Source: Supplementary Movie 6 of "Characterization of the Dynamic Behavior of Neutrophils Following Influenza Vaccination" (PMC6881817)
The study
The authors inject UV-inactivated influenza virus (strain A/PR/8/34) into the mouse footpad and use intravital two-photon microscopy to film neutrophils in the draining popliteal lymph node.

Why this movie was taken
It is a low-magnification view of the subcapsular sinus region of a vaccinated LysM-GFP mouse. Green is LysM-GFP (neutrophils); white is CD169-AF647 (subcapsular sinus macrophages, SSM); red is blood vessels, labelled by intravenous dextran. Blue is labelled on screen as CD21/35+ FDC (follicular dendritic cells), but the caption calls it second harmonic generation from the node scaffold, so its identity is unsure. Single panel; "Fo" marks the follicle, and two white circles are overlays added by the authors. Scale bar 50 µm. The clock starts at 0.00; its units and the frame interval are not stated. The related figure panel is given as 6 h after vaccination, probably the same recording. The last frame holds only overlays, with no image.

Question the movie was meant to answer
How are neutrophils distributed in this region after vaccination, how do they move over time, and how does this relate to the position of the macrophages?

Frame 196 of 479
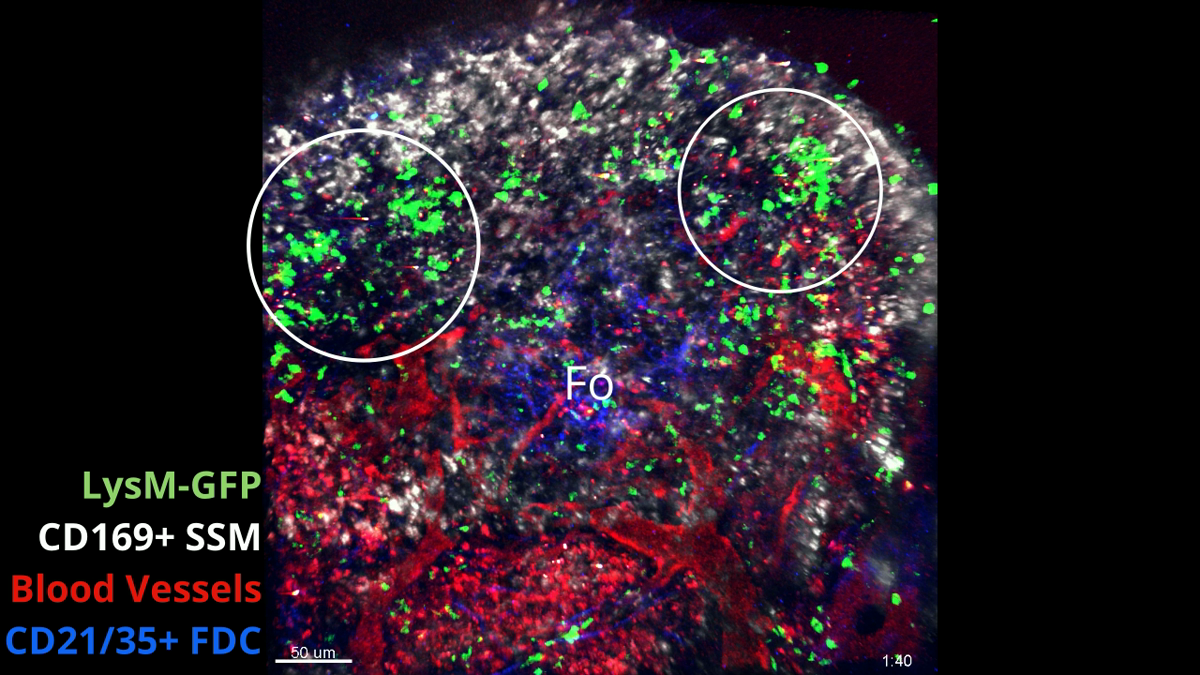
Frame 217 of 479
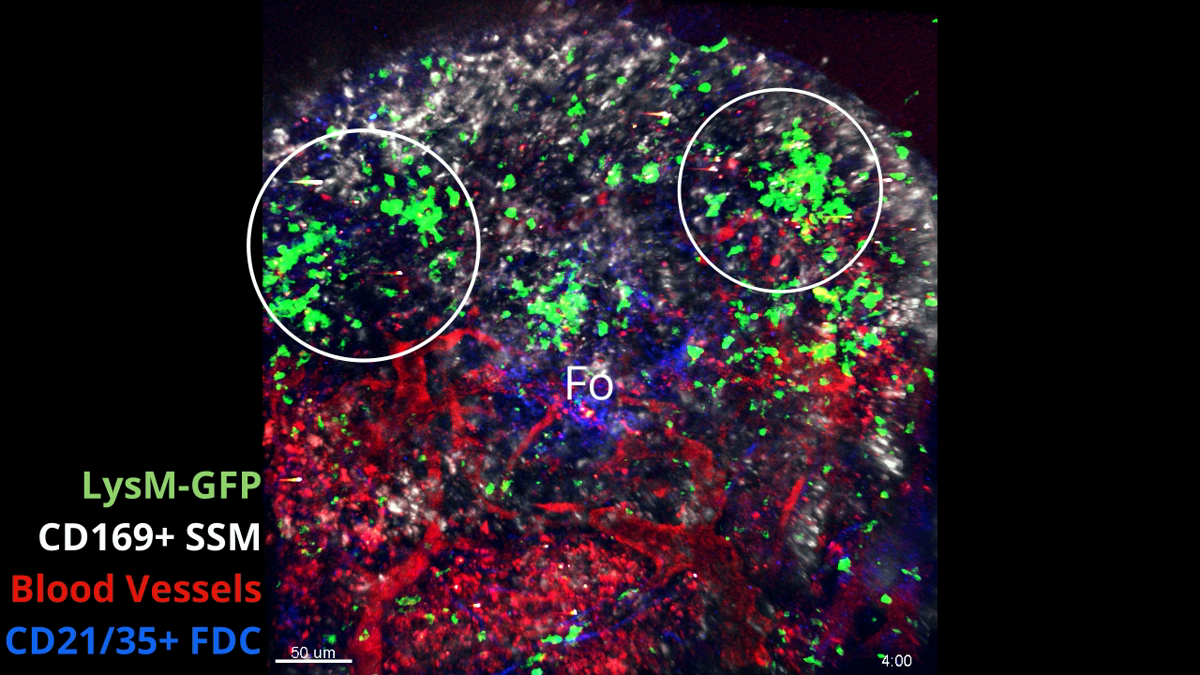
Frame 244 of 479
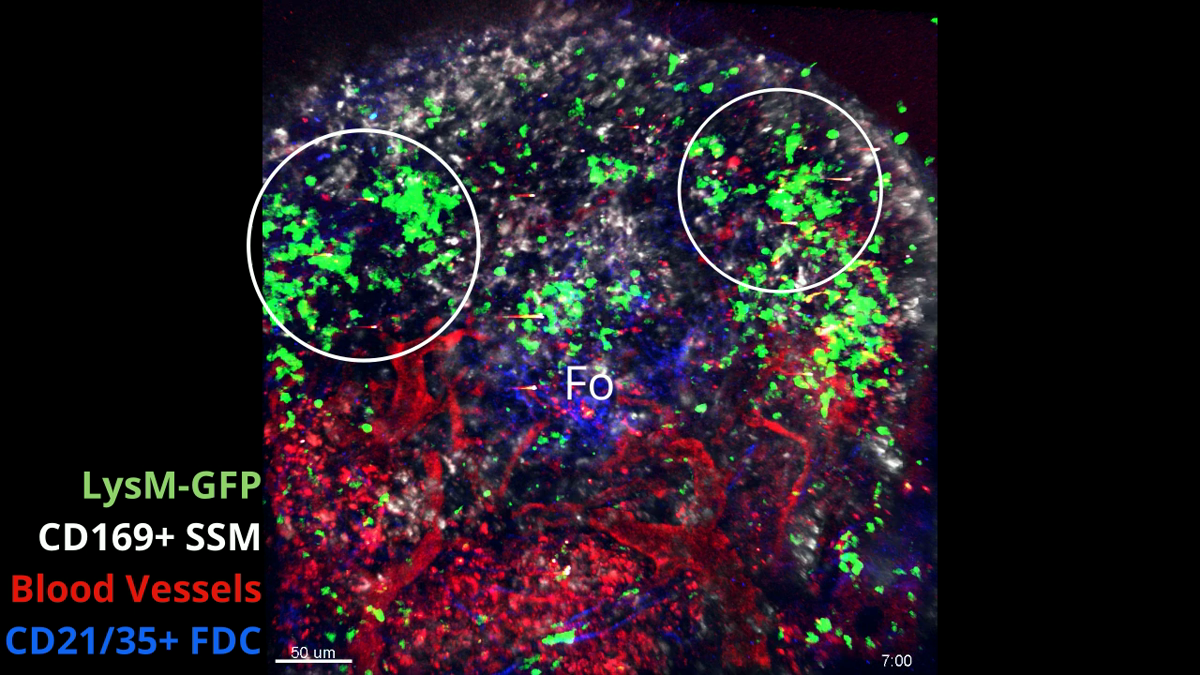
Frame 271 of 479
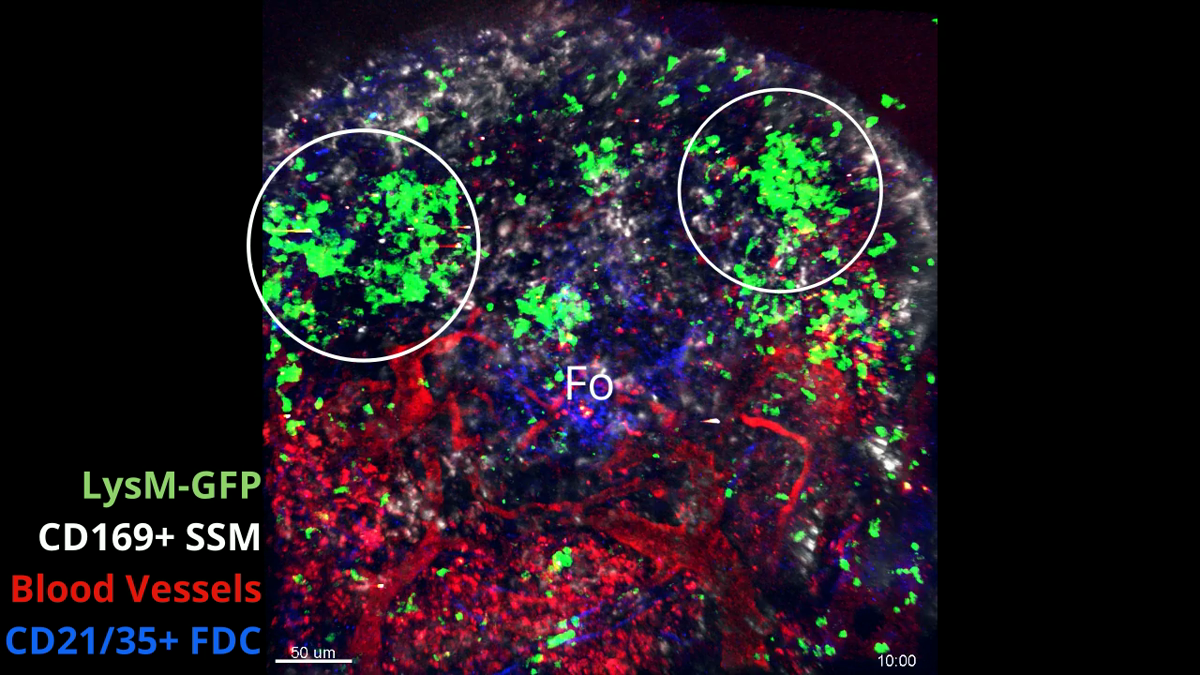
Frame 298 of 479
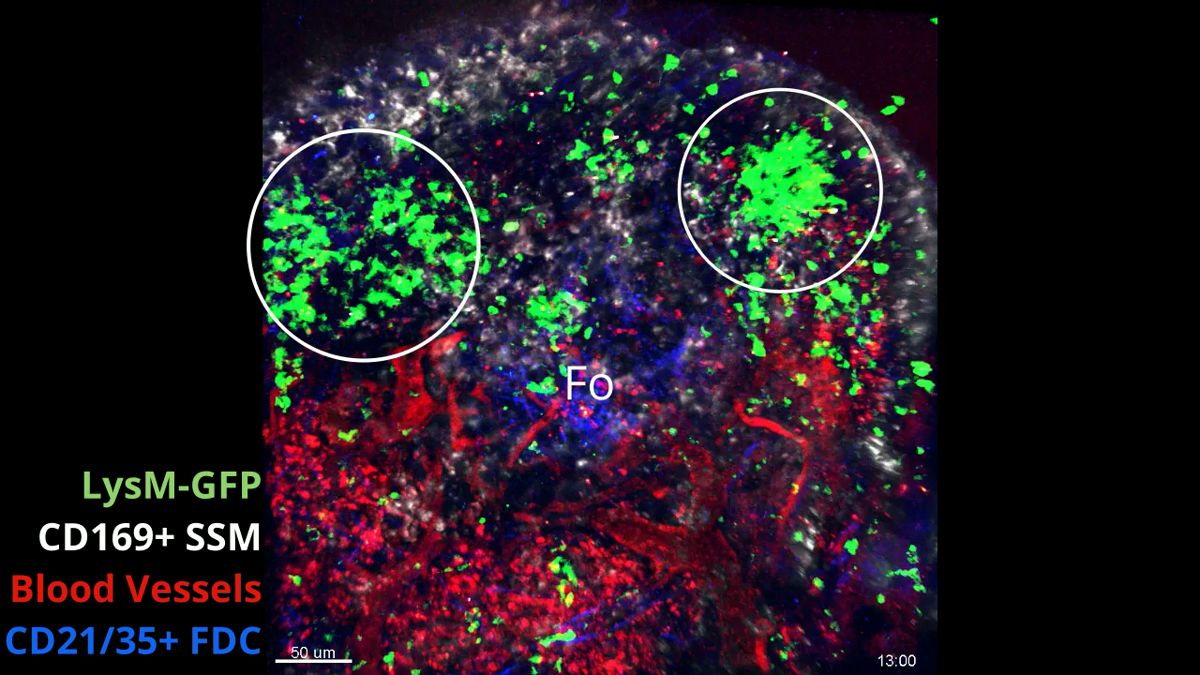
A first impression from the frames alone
Large, persistent swarms occupy CD169-sparse tissue, while swarms among CD169+ cells stay small and transient. Frames: the neutrophils that form the lasting mass beside the vascularized flank and the broad mesh opposite lie mostly in tissue with little CD169 signal. Groups among visible CD169 signal (follicle edge, within the capsular band) form and shrink or disperse within minutes. The CD169+ network between the two territories stays nearly free of large clusters until the end. Established knowledge: in other tissues, resident macrophages can cloak small lesions and so limit neutrophil swarming. Inference: intact CD169+ cells may restrain swarm growth, with large swarms escaping where macrophages are missing or lost. This is a different relation from simple attraction to macrophages. Alternatives are that macrophages died there before recording, that swarms displace or mask CD169 signal, or that the sinus anatomy simply lacks these cells at those sites.

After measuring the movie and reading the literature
Lasting neutrophil swarms form beside dense macrophage zones
In one vaccinated mouse lymph node, the two biggest and longest-lasting neutrophil crowds (2 of 18) sat where macrophage label was patchier than in neighbouring tissue, but both were already starting when filming began and many brief crowds sat where label was just as low, so the movie does not show that macrophages hold crowds back.

The question is whether neutrophil swarms grow large and last only where sinus macrophages are missing. The tests that would settle it (macrophage label before swarming, raw depth stacks, a death marker, depletion) cannot be run on this movie. I measured neutrophil cover and displayed CD169 in 89 images, 20 s apart.

The neutrophil half holds. Of 18 dense groups, 2 last throughout, each 4.6-5 times larger than the next; 14 end earlier and 2 are cut off by the end. Two of the 14 last 15-20 min, so 'within minutes' is too strong. The central CD169+ net stays almost swarm-free until the last minute.

The macrophage half is weaker. Against tissue at the same distance from the capsule, swarm footprints start 18-41% poorer in CD169 in 4 of 4 depth bands, a real difference in this node. Yet both circled sites had about the field's average, the right swarm filled initially bright and dim parts alike, and 7 of the 16 other groups formed at lower relative CD169 than either lasting swarm. Both lasting swarms were under way within two images, so what preceded them is unseen. Correlations with initial CD169 change sign with region; those with CD169 at 8 min exceed chance but come after swarming began.

Much of the sparseness develops during filming. At 5 min swarm sites had faded more than matched tissue in 3 of 4 bands, which favours local macrophage loss or displacement; by 20 min the fractions were close in 3 of 4, which favours a general cause such as bleaching or focus. A step in all channels near 24 min makes late CD169 unreliable.

My reading, about even odds, is that these two swarms gather in flanking areas beside the densest macrophage layer, where label is patchy. Macrophage death there is the main rival. Restraint by living macrophages is untested and poorly supported. Movie 7 has one swarm in a CD11c-YFP-poor, virus-rich stretch; this fits death or restraint.

The paper calls the swarms macrophage-associated and plots more neutrophils inside the macrophage area than outside; its figure 6F still shows the masses in CD169-dark tissue. Swarm growth with loss of sinus macrophages is already in print, as the source itself states, and reviews and PMC4401519 describe macrophage-layer loss and cloaking; the two primary papers could not be opened. What remains new is only an untested lead: swarm lifetime against local CD169 density.

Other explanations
1. Macrophage death at those sites drives the big swarms (the source authors' model).
FOR: UV-influenza kills these macrophages; faster early fading at swarm sites in 3 of 4 depth bands; left-circle CD169 falls 49 -> 24 by 3.3 min while green goes 0.11 -> 0.16; Movie 7 CD11c-YFP falls at its one swarm.
AGAINST: swarm-free tissue at the same depth reaches nearly the same loss by 20 min in 3 of 4 bands; no death marker. Likelihood 0.3.

2. Intact CD169+ cells restrain swarms (the first reader's idea).
FOR: depth-matched initial CD169 lower in 4 of 4 bands; net nearly swarm-free; two very brief groups in CD169-rich follicle.
AGAINST: 7 of 16 non-lasting events formed at lower relative CD169 than both lasting swarms; the right mass covers initially bright tissue too. Depletion studies, as reviewed, lowered neutrophil recruitment (QS-21) or left movement to the sinus unchanged (S. aureus). Likelihood 0.1.

3. Neutrophils hide or displace CD169.
FOR: early faster fading where neutrophils gather; low W and swarms coincide late.
AGAINST hiding: W is read off green, and red/blue light within green is low in the large swarms late (about 30, vs about 50-95 in follicle and medulla groups), though compression and red dextran confound this. Displacement is not tested. Likelihood 0.1.

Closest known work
Nearest opened: PMC6881817 (source): same swarms; states that earlier infection work found swarm growth correlated with removal of subcapsular sinus macrophages, and itself proposes macrophage death. Left over: no test of local CD169 against swarm size or lifetime.
PMC4401519 (opened): swarms in interfollicular and medullary zones after inactivated S. aureus; states swarming can cause loss of SCS macrophages; an injury-induced follicle swarm partly clears after about 1.5 h. No CD169 density versus lifetime.
PMC6413714 (opened): review; neutrophil recruitment can interrupt the SCS macrophage layer; influenza-vaccine necrosis of these macrophages is independent of neutrophils; depletion has mixed effects.
PMC9038224 (opened): review; resident macrophages can cloak micro-lesions and stop attractant gradients; not about CD169+ sinus cells.
PMC2569002 (Chtanova 2008) and PMC6474841 (Uderhardt 2019): tried, not available; known here only through the papers above.

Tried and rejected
Tile correlation of initial CD169 with late swarm cover: sign depends on region; the tests beyond the null use CD169 after swarms began, or one chosen depth band. Local CD169 loss as a swarm marker: faster at swarm sites early in 3 of 4 depth bands, similar by 20 min in 3 of 4; unresolved rather than rejected. CD169 hidden under green: no sign, test confounded. Drift: too small. Late rise of CD169 in the central net: confounded by the 24-min step in all channels. Noted, not pursued: a bright white patch in the lower follicle at about 17-23 min with small brief neutrophil groups. No tests on raw z-stacks, depletion or death reporter were possible.

